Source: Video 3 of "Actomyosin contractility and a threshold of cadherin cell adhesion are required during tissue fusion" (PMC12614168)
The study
The upper lip forms when two facial outgrowths, the medial and lateral nasal processes, meet and fuse. The authors culture dissected midfaces of mouse embryos, film them live, and use inhibitors and mouse mutants to ask which cell behaviours fusion needs.

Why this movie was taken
It is part of the basic description of F-actin in wild-type embryos, and is the oldest of three stages filmed: 16 tail somites (ts), about embryonic day 11.0. The explant is embedded in agarose with SiR-Actin, a live F-actin probe (shown cyan-white). Single panel, a 3D rendering of a spinning disk confocal series (20x objective) centred on the region where the two processes meet; the frames shown do not label which is which. Images were taken every 10 or 20 min; the clock (h:mm:ss) runs from 0:00:00 to 20:39:30. Scale bar 50 µm. A red arrowhead added by the authors marks an actin structure. Probe signal rises over time and display thresholds were adjusted during the movie, so overall brightness is not a reliable measure.

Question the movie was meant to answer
How is F-actin arranged where the nasal processes meet at this stage, and how do it and the tissue shape change over time?

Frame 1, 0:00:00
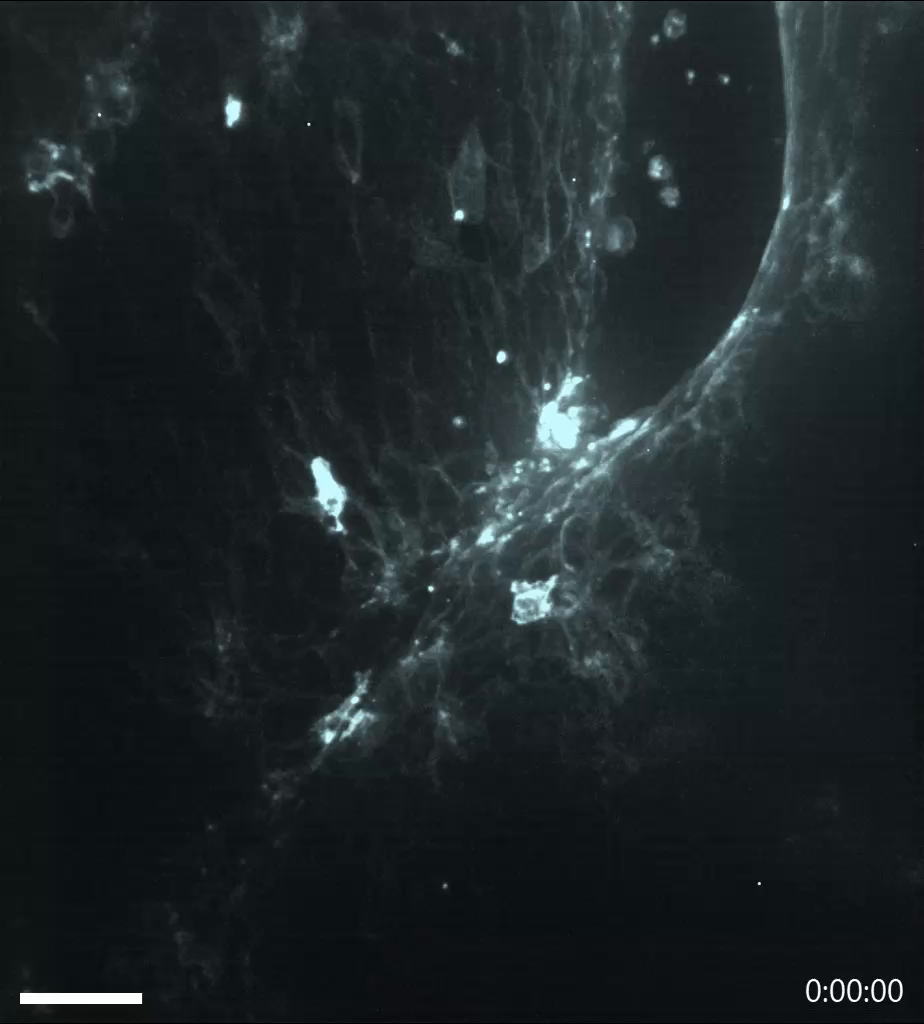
Two outgrowths of the embryonic face, the medial and lateral nasal processes, are partway through joining to make the upper lip. Each has a mesenchymal core wrapped in epithelium. In facial fusion generally, the opposing epithelia adhere into a seam, which is then cleared by some mix of cell movement, extrusion and death so that the mesenchyme becomes continuous. Actin filaments can serve this by reinforcing junctions, driving protrusions or, with myosin II, pulling margins together. SiR-Actin shows where filaments are but not whether they are under tension, so changes in tissue shape must supply that evidence.

At the start, the processes already meet at a vertex below an open gap, probably part of the nasal groove. F-actin lines the gap's smoothly curved margin in nearly continuous bundles, as a supracellular cable might, while the opposite margin carries finer strands along elongated cells. The two converge on an intensely labelled cell cluster, and from there an irregular actin-rich band runs on between the processes for well over 100 µm, probably the contact line or young seam. Rounded bodies in the gap are probably shed cells, and the isolated bright cells may be dying or simply taking up more probe. Whether the gap closes like a zipper from this vertex is the thing to watch.

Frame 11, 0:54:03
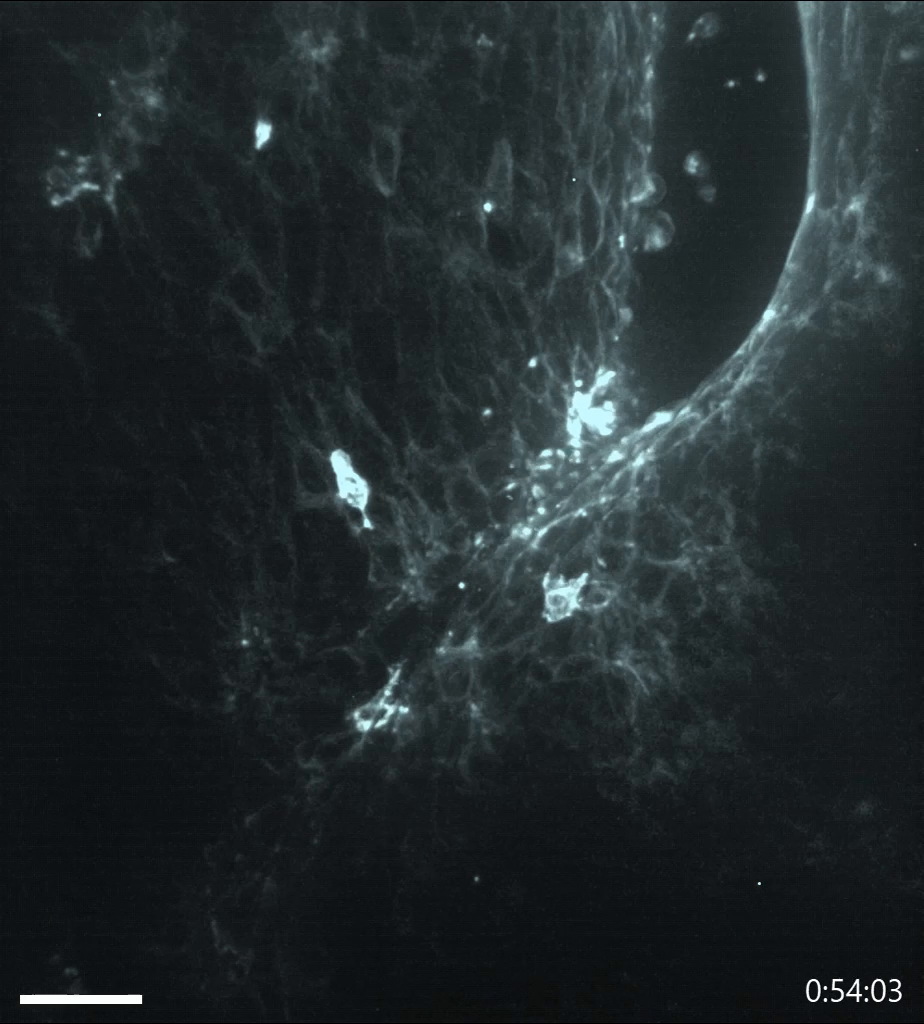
Over this first hour both margins of the gap begin to shorten along their length, while the contact holds and the gap does not zip shut. Actin marks along each margin draw together and toward the vertex by roughly 5%, yet none is lost into it, so this is shortening rather than closure from the vertex. The flank beside the straighter margin compacts in the same direction: its upper, isolated bright cell comes about 12 µm closer to the elongated one near the seam. The gap itself narrows by only a few micrometres once shared drift is discounted. The curved margin's supracellular-looking bundle stays smooth and continuous as it shortens, which fits a contracting cable, though compaction of the tissue beneath it or a slight tilt would look the same.

The intensely labelled cluster at the vertex becomes less compact and more splayed, and the actin foci just below it regroup, probably as cells there exchange contacts or shed fragments. On the opposite margin, a second rounded cell becomes distinct beside the first within about ten minutes, and both persist. They could be extruding or rounding for division; neither visibly detaches. More cell outlines are now resolved in the flanks, probably from probe uptake rather than new actin assembly.

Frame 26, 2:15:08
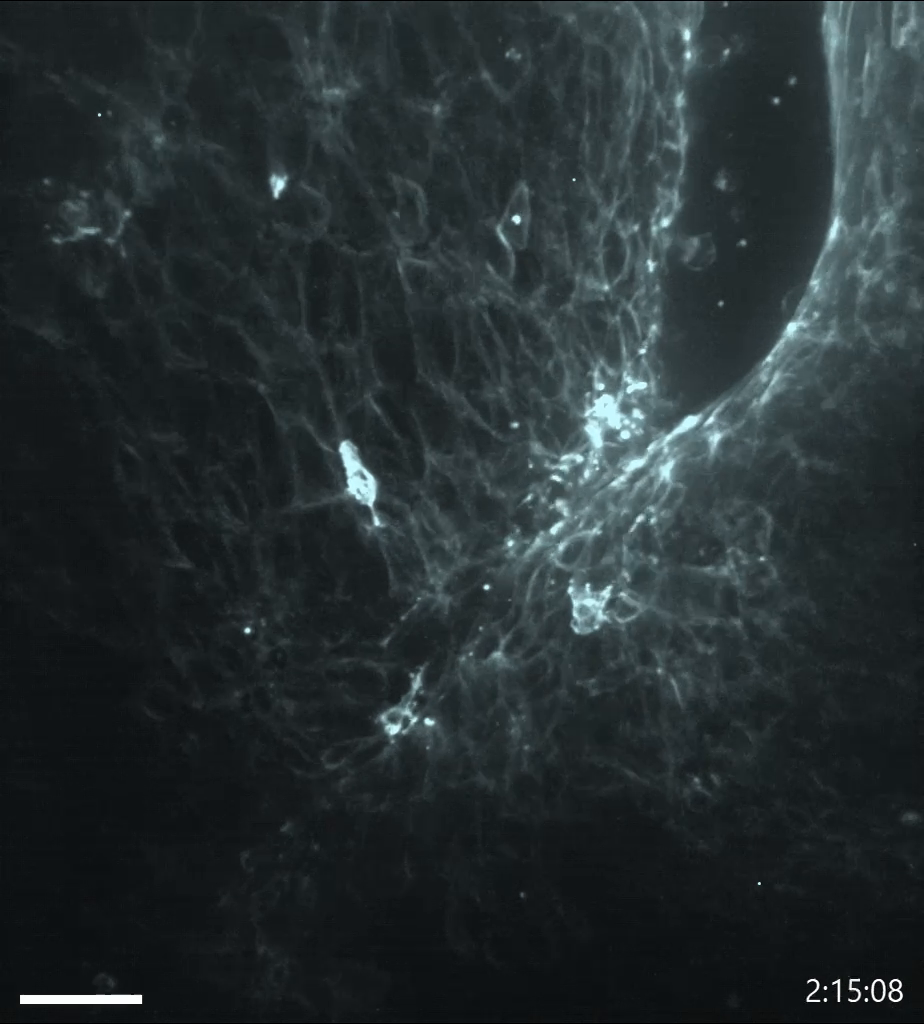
Tissue in the flank beside the straighter margin keeps moving toward the contact region, and both margins go on shortening along their length, yet the gap still does not zip shut. An intensely labelled cell in the upper flank closes on the one nearer the seam by roughly 25 µm in 80 minutes, and neighbouring outlines shift the same way. Actin marks on the straighter margin about 100 µm from the vertex come some 10 µm closer to it, and those on the curved margin about half that, without disappearing into the vertex. Because structures at different distances move by different amounts, whole-explant drift cannot explain this. Contraction along the margins and tissue compaction are both possible, as is tilt of the explant seen in projection. The gap narrows by at most a few micrometres, and the curved margin's actin bundles stay smooth and continuous.

The actin-rich cluster at the vertex goes from a nearly solid mass to separate beads and small rings. Blebbing or fragmentation of dying cells would look like this, but intense junction remodelling is possible, and no death marker is present. On the straighter margin, one rounded cell now protrudes farther into the gap, favouring extrusion over rounding for division, while its companion is no longer distinct.

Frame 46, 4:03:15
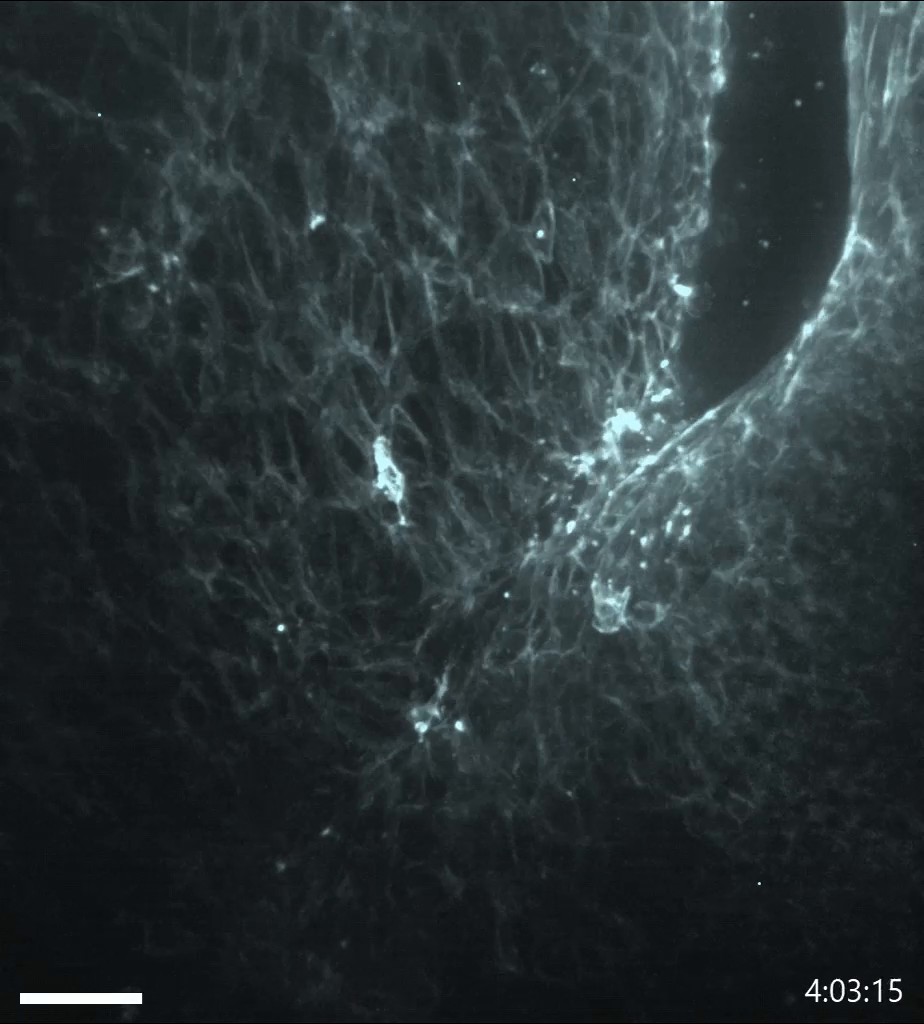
The flank beside the straighter margin keeps converging on the contact region, now more slowly, and the elongated cell joins in. The upper intensely labelled cell comes about 16 µm closer to the elongated one in 108 minutes, against 25 µm in 80 before. The elongated cell in turn comes about 5 µm closer to the vertex and 4-7 µm closer to both margins, so shortening now spans the flank as far as the contact, by compaction, bending or tilt. Lengthwise shortening of both margins slows and almost ceases after about 3 hours. The gap narrows by several micrometres midway up, mainly because the straighter margin advances relative to the vertex; its lower end does not zip shut.

The rounded cell on that margin protrudes clearly by 2:53, then gives way around 3:09 to a compact, intensely labelled remnant that stays attached. Collapse of a dying, extruding cell fits best, though retraction is possible. New actin foci accumulate beneath the curved margin's bundle; they are perhaps fragments engulfed by neighbours, or cells remodelling. The bundle itself stays continuous past the vertex and looks straighter, which is compatible with tension but does not show it.

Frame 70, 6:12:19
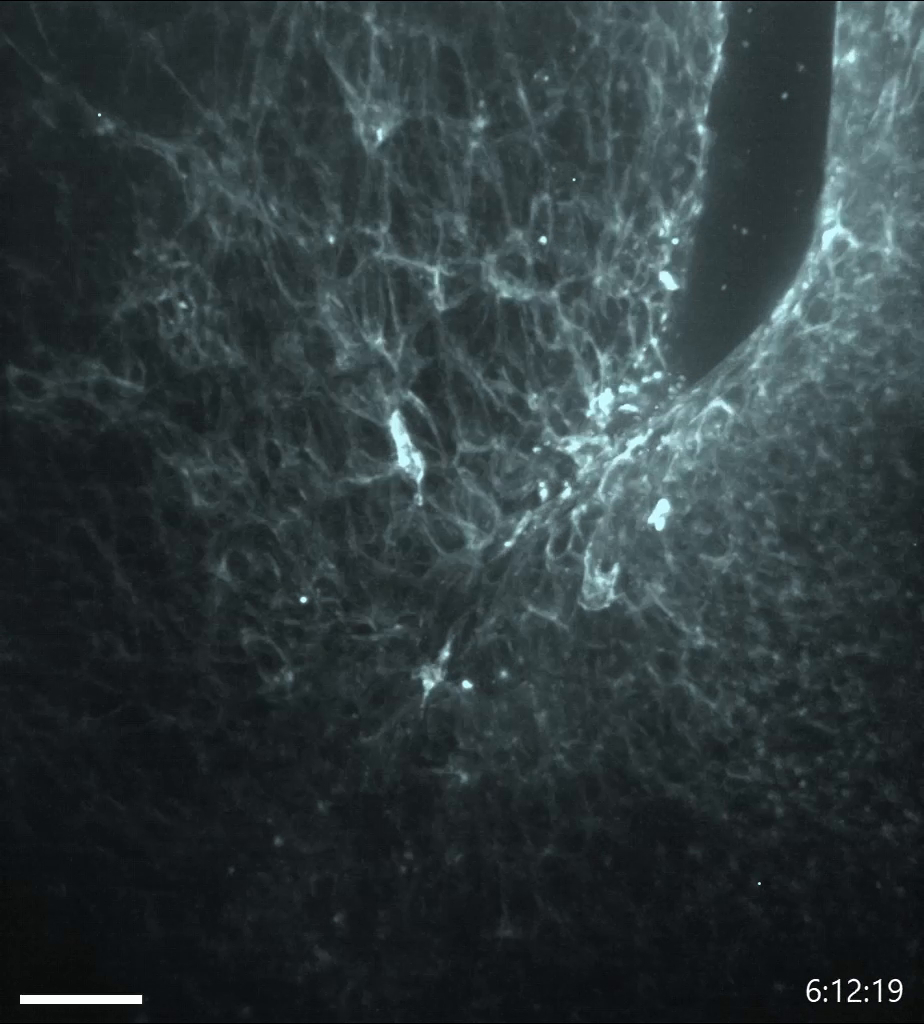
The whole region around the contact now gathers together, and the gap narrows without zipping. The elongated cell comes about 10 µm closer to the vertex and 9-13 µm closer to the straighter margin, so the flank between them shortens across its width rather than from above as before. Below the vertex, the lower intensely labelled cell near the seam comes about 10 µm closer to both the elongated cell and the ragged cell beneath the curved margin. Tissue compaction or explant bending could do this. The gap narrows by roughly 6-9 µm midway up, this time mainly because the curved margin advances and flattens. Its vertex keeps roughly its distance from the ragged cell, so the upward shift is shared tissue movement, not reopening.

The curved margin's bundle becomes less even and more beaded, while an actin-rich focus strengthens at its bend. A uniformly contracting cable is therefore not an obvious explanation for the narrowing. Beneath it, scattered foci gather stepwise into one compact body, probably debris collected by a phagocyte or a condensing dying cell. Beads persist at the vertex, and the extruding cell's remnant stays attached.

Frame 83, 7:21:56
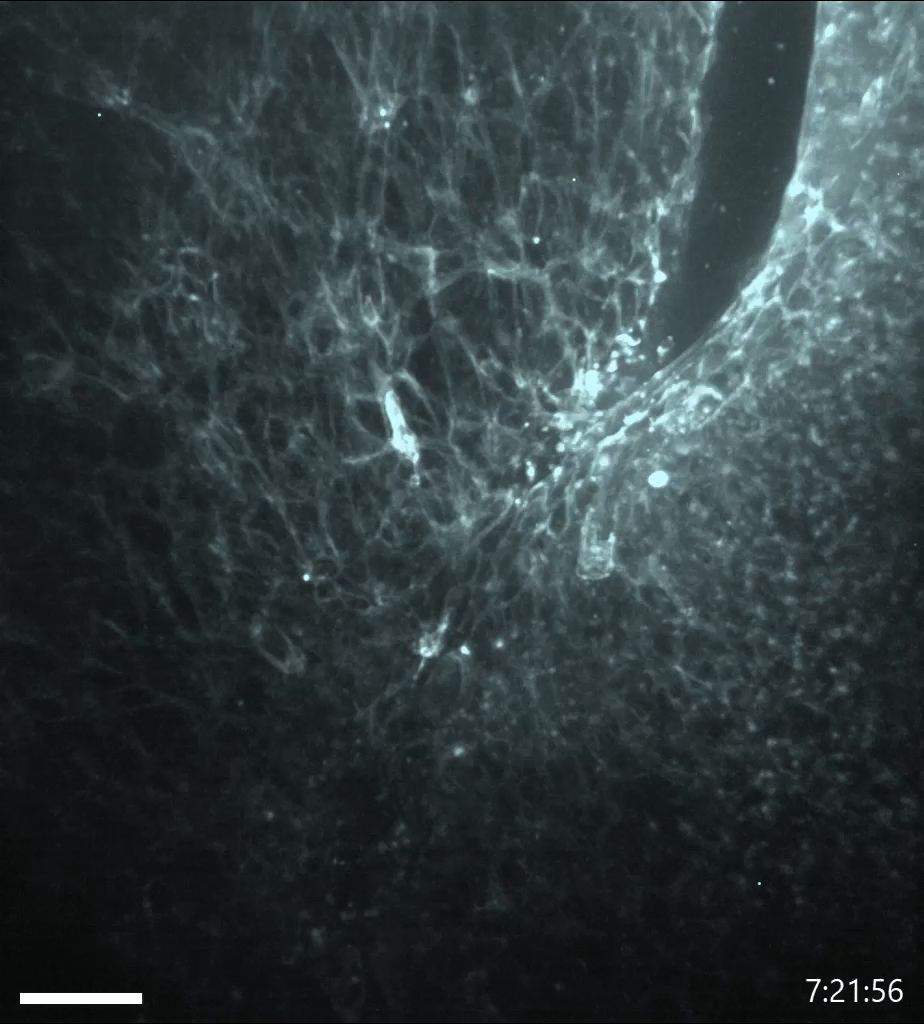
The curved margin keeps advancing, so the gap narrows by another 8 µm or so, still without clear zipping. Its actin-rich bend comes about 7-8 µm closer to the elongated cell in the opposite flank, while the straighter margin moves only 2-3 µm relative to that cell. Convergence within the flanks is now only a few micrometres. This suggests that bulging or bending of the curved-margin process is narrowing the gap.

Just behind that margin, actin now resolves into a branched mesh of cell outlines and roughly parallel strands, with short spurs at the bend. Adjusted display accounts for some of this, but the arrangement suggests tissue several cells deep carries the actin, rather than one edge cable. Deeper in the same process, fine cell outlines give way to many separate actin foci, which more than double in number. Actin may be condensing within these cells, or a different layer may have entered the sampled depth.

The two-lobed body beneath rounds into a single smooth ball by about 7:00, supporting condensation of a dying cell or engulfed debris. The extruding cell's remnant shrinks and lies flatter against its margin, probably through breakdown or clearance, while beads at the vertex regroup without disappearing.

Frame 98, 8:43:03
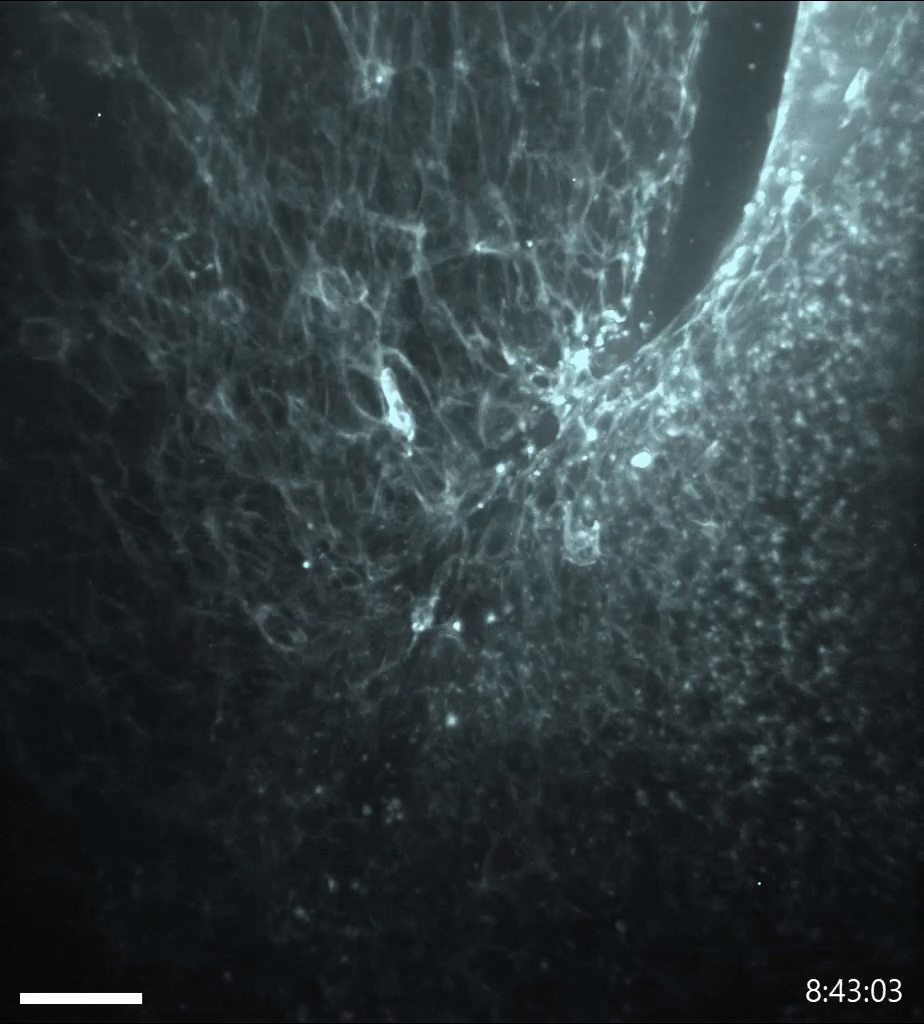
The curved margin keeps advancing on the opposite flank, and the gap narrows by at least another 5 µm. Its bend comes about 8 µm closer to the elongated cell, while the straighter margin shifts the same way by only 3-4 µm. Both margins therefore move together, with the curved one faster. The smooth ball beneath the curved margin comes about 3 µm closer to the same cell. The advancing process may now be pushing or bending its neighbour, although tilt would look similar. The vertex does not zip.

The curved margin's angular bend and spurs relax into a smoother arc lined with actin foci, so the earlier focus was not a lasting contractile point. Foci also go on multiplying through the process behind it. Near the margin, an arc of actin completes a ring about 17 µm across by 8:04 and is lost at 8:43. Mitotic rounding or a cell being extruded would fit, but no daughters are visible, and a change in sampled depth could hide it.

A small dark pocket becomes distinct in the seam just below the vertex cluster, perhaps a local loss of contact, a cleared cell, or weakly labelled cells.

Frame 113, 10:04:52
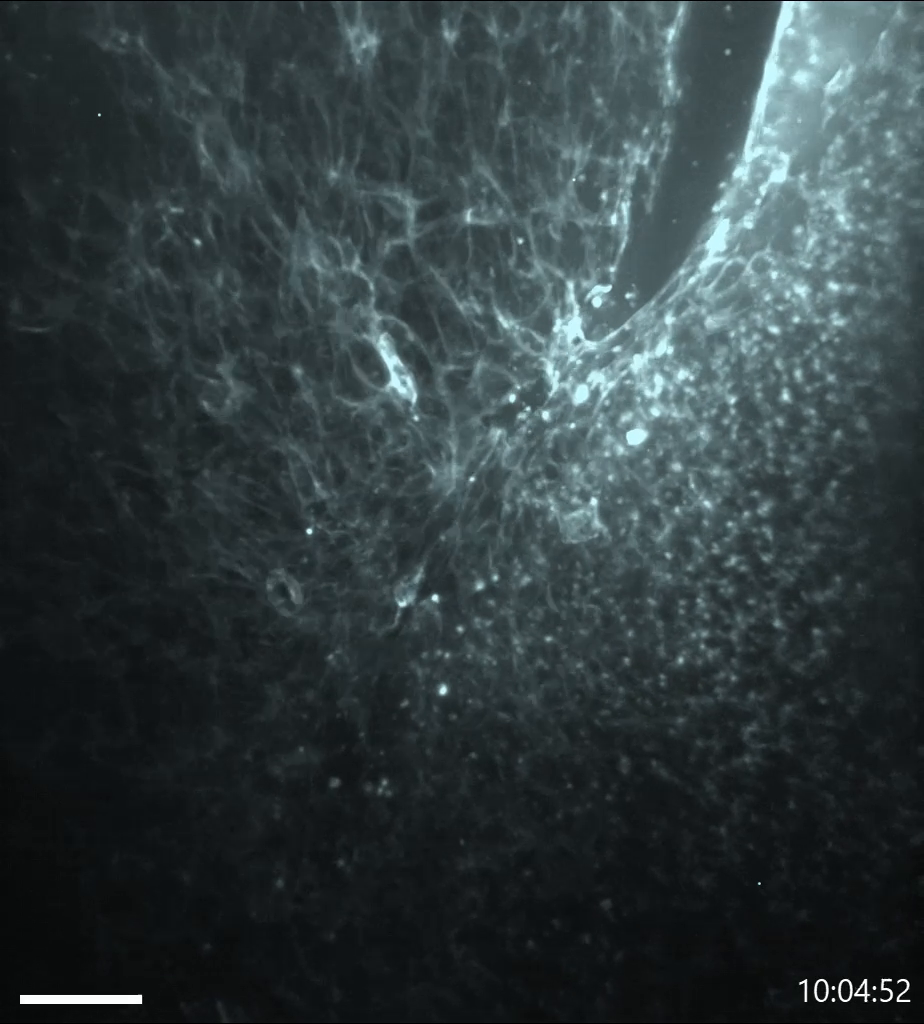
The gap stops narrowing because both margins now shift together toward the elongated cell, while cells at the vertex reorganise actin into a smoother edge. The straighter margin comes about 5 µm closer to that cell and the curved margin at least as much, so the upper flank still shortens while the gap keeps nearly its full width. Below the contact, movement pauses: the ball beneath the curved margin stays within about 2 µm of its earlier distance from the elongated cell. That cell and the lower labelled cell separate by about 5 µm along the seam, so the earlier compaction there has paused or slightly reversed, though tilt could contribute.

The vertex beads give way to a compact, branched cluster. By 9:37 a concave actin arc clearly joins it to the curved margin, and it persists. Cells there are probably re-forming a continuous edge as debris clears. The arc could be under tension, but the gap does not zip shut. Just inside the gap, several fragments become one comma-shaped body, probably shed cell debris.

The dark pocket loses its rounded outline by 9:10, but a dark strip containing small foci remains. This weakens the idea of one cell being cleared and leaves local loosening or weakly labelled cells possible.

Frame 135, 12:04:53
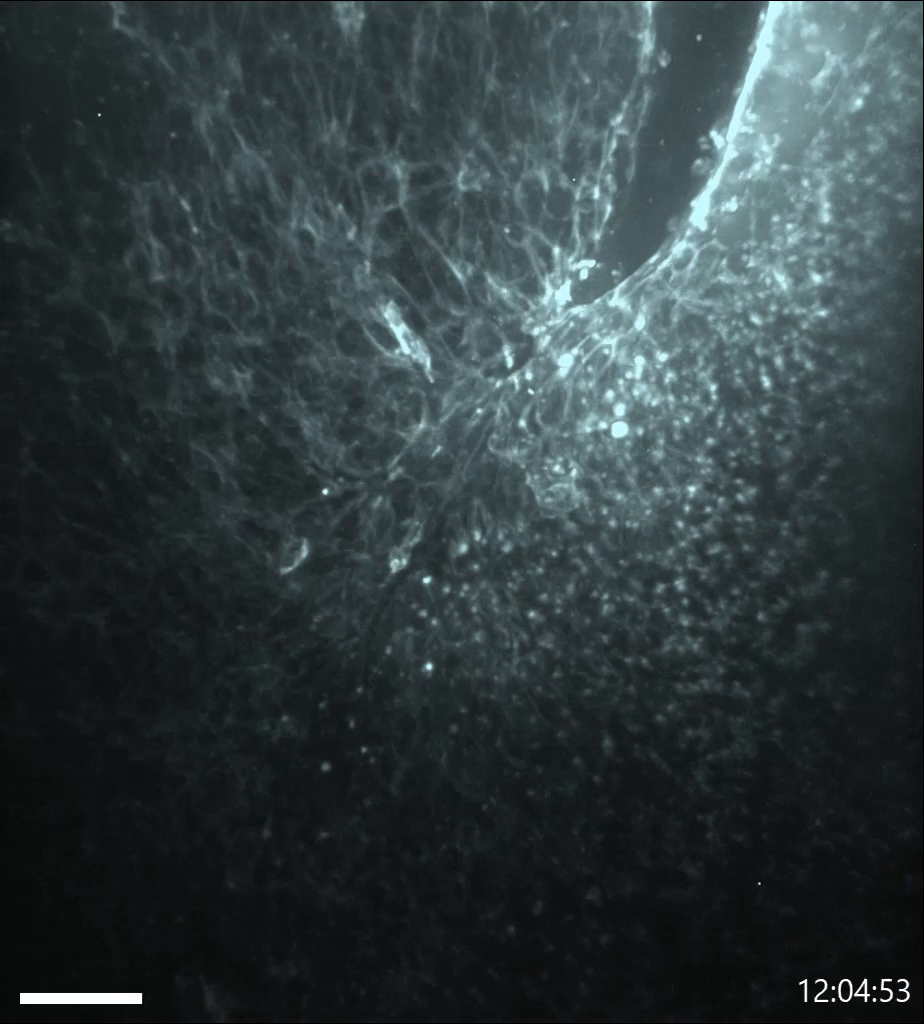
The tissue below the contact converges again after its pause, but the gap widens instead of closing. The vertex, the smooth ball and the ragged cell each come about 7-8 µm closer to the elongated cell opposite. Both margins shift that way, the straighter one by roughly 11 µm, and the gap opens by roughly 5 µm in its upper part. Flank compaction, bending or tilt would fit; zipping would not.

Below the vertex, by about 11:26-11:43, actin strands align into a nearly straight line continuing from the curved margin for tens of micrometres along the seam. Cells there are probably building a shared boundary, perhaps under tension, or a previously hidden layer has come into view. A dark crescent persists beside this line, with its foci merged into one elongated focus, favouring local loosening with debris over weak labelling.

Rounded bodies accumulate on the curved margin from about 10:43, probably extruding or blebbing cells. In the lower flank, a ring-shaped cell collapses to a crescent by 11:26; death, reshaping or a depth change could explain it.

